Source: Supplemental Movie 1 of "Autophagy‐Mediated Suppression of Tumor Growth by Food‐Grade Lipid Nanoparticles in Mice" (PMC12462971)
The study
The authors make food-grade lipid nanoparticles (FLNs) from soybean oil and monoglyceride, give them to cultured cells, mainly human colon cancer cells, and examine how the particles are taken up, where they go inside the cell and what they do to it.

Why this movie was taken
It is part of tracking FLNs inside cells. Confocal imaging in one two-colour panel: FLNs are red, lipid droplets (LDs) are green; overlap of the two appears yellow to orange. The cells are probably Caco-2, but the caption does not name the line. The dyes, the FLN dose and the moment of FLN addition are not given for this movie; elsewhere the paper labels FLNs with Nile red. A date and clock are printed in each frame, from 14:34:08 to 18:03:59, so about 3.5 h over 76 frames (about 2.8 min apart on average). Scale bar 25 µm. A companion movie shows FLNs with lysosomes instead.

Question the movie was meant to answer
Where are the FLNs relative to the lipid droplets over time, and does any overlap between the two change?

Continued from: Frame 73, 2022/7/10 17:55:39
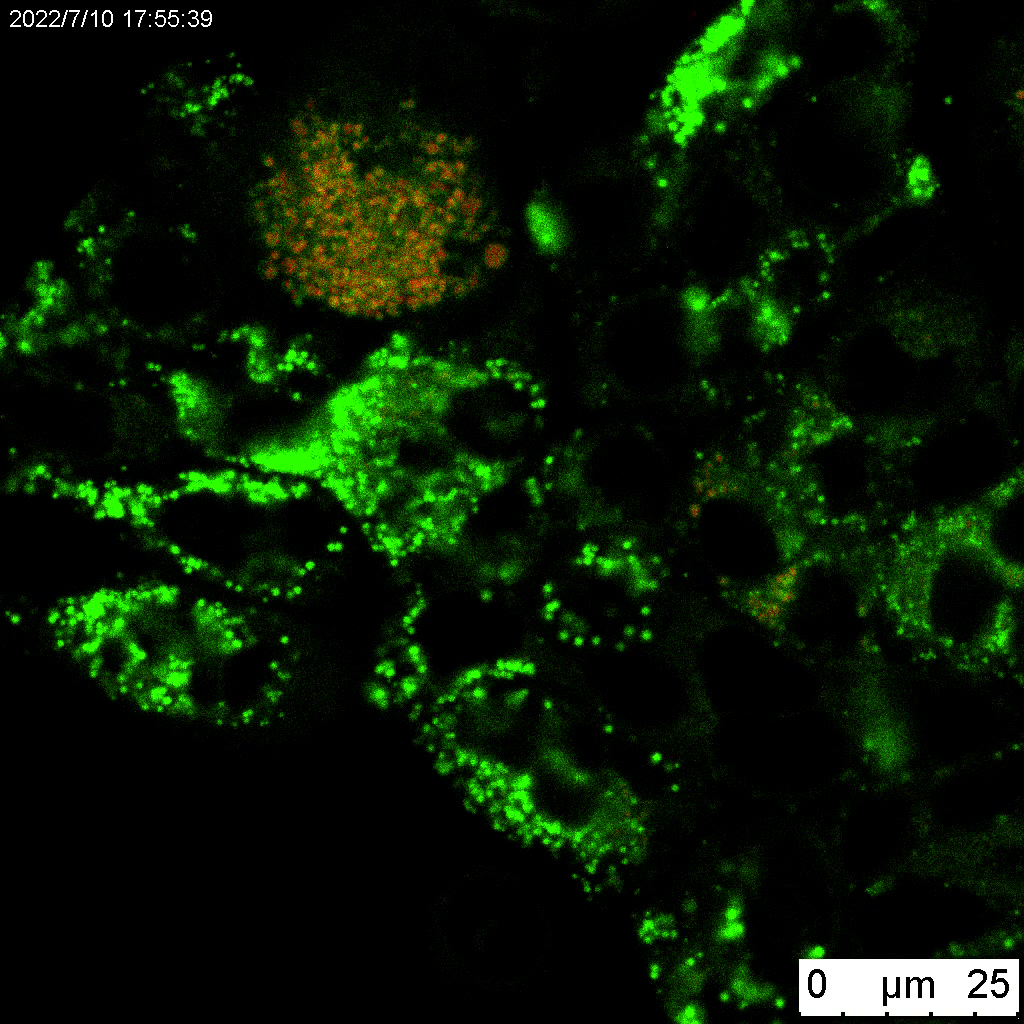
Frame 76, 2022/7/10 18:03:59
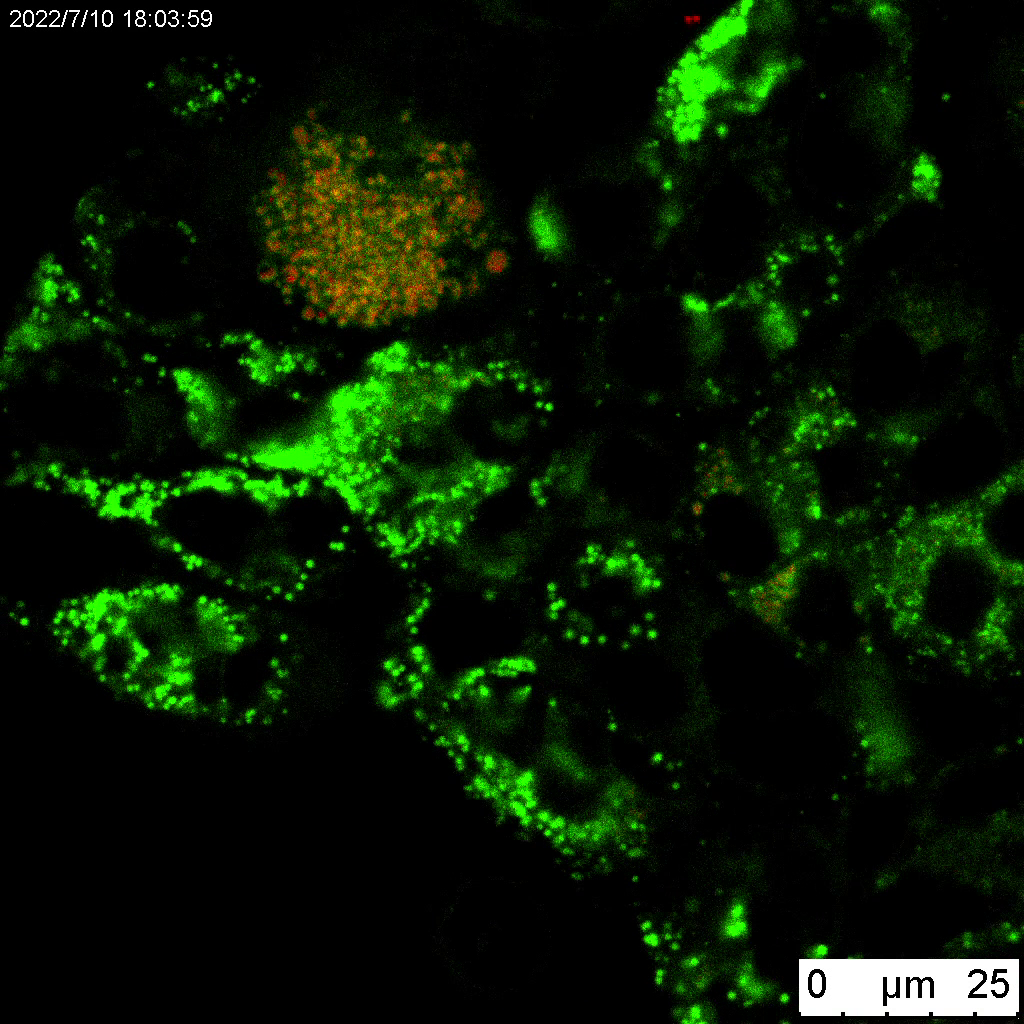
The cells end the recording with FLN label strongest in the rounded cell and the perinuclear patches, while their brightest droplets show almost none. Over these eight minutes the rounded cell's label barely rises, so loading has slowed in this plane. Its granules keep their mixed signal, and a few at its margin are more strongly FLN-labelled. The large marginal granule stays separate, so it is a lasting compartment. Both perinuclear patches persist. Faint specks also remain in the large cell's haze and in the droplet-rich cells, including the one at the sheet's lower edge, which supports weak labelling beyond the first cells.

A small FLN-only signal appears just outside the arc-shaped store in the last frame. FLN-only specks have appeared at this margin before, so it is probably another particle cluster rather than noise, but it does not show uptake.

Overlap therefore rose over 3.5 h, but in selected granules and faint specks rather than across the droplet pool. Endosomal or lysosomal retention and label transfer into small droplets both remain possible; a lysosome marker or lipid tracing would be needed to separate them.

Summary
These colon cancer cells (probably Caco-2) store neutral lipid in droplets that form at the ER. FLNs bring in similar lipid, which may be held in endosomes and lysosomes or broken down and re-stored. From 14:34 the cells held very unequal droplet stores, many around nuclei, with no convincing FLN signal for about an hour. The apparent change of cells at 14:51 was an imaging shift, since the original cells were back by 14:57. Individual beads moved, but the droplets around the oval nucleus kept their perinuclear position to the end. FLN signal appeared faintly at about 15:33, and distinctly by 15:41, on granules that one rounded cell had held from the start. By 16:07-16:32 it had also built up beside a dark, nucleus-like area in a dim region. From 16:18 some FLN signal also stood apart from any droplet marker. The rounded cell's label kept rising and slowed in the last minutes, and weak specks spread to the haze of several droplet-rich cells. The brightest droplets gained almost none. No overall loss or gain of fat can be established, because depth shifts changed droplet brightness.

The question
The movie answers this partly. Overlap rises, but in selected places. There is none detectable at 14:34 or 14:57, mixed pixels in one cell at 15:41, stronger mixed granules plus perinuclear patches at 16:32, and FLN-rich granules plus faint specks in other cells at 18:03. The brightest droplets stayed at their starting level, with a rise of less than about 1% of the signal reached in the granules. FLN-only bodies, one lasting from about 16:18 to 16:51, show that not all FLN signal meets the droplet marker. The frames do not show whether overlap means particles in endosomes or lysosomes that also take up droplet dye, or lipid or dye transfer into small droplets, or broad autofluorescence in altered granules. Other work supports both routes: Caco-2 cells endocytosed Nile red-labelled oil emulsions (PMC5707566), whereas Nile red passed from polymer nanoparticles into prostate cancer cells mainly by contact, without the particles being endocytosed (PMC4355425). Addition time, dyes and single-label controls are missing, so uptake kinetics cannot be given.

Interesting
1. FLN signal favours a cell filled with fine, weakly stained granules over neighbours packed with bright droplets. Uptake may depend on cell condition, access or the kind of granule rather than fat stores. The pattern is clear, but it rests mainly on one cell, so the cause is uncertain. Viability and membrane dyes, z-stacks and counts over many cells, with FLN-free controls, would test it.

2. That cell's granules load with FLN label while most stay just under a micrometre; one at its margin reaches about 2.5 µm. Label fills the granules rather than rimming them. Loading of existing endolysosomes, dye uptake by small droplets, or cell injury could do this. I am fairly sure of the loading and unsure of the granules' identity. In the companion movie, one granular cell gains FLN signal in and beside large lysosome-marked bodies, while many FLN specks lie outside lysosomes, so lysosomes are plausible but unproven. LAMP1 and perilipin markers, with electron microscopy, would identify them.

3. Droplets stay around the oval nucleus for 3.5 h while beads rearrange. ER or cytoskeletal crowding may hold them there. I am fairly confident of the persistence, but only guessing at tethering. Fast 3D tracking with and without microtubule disruption would test it.

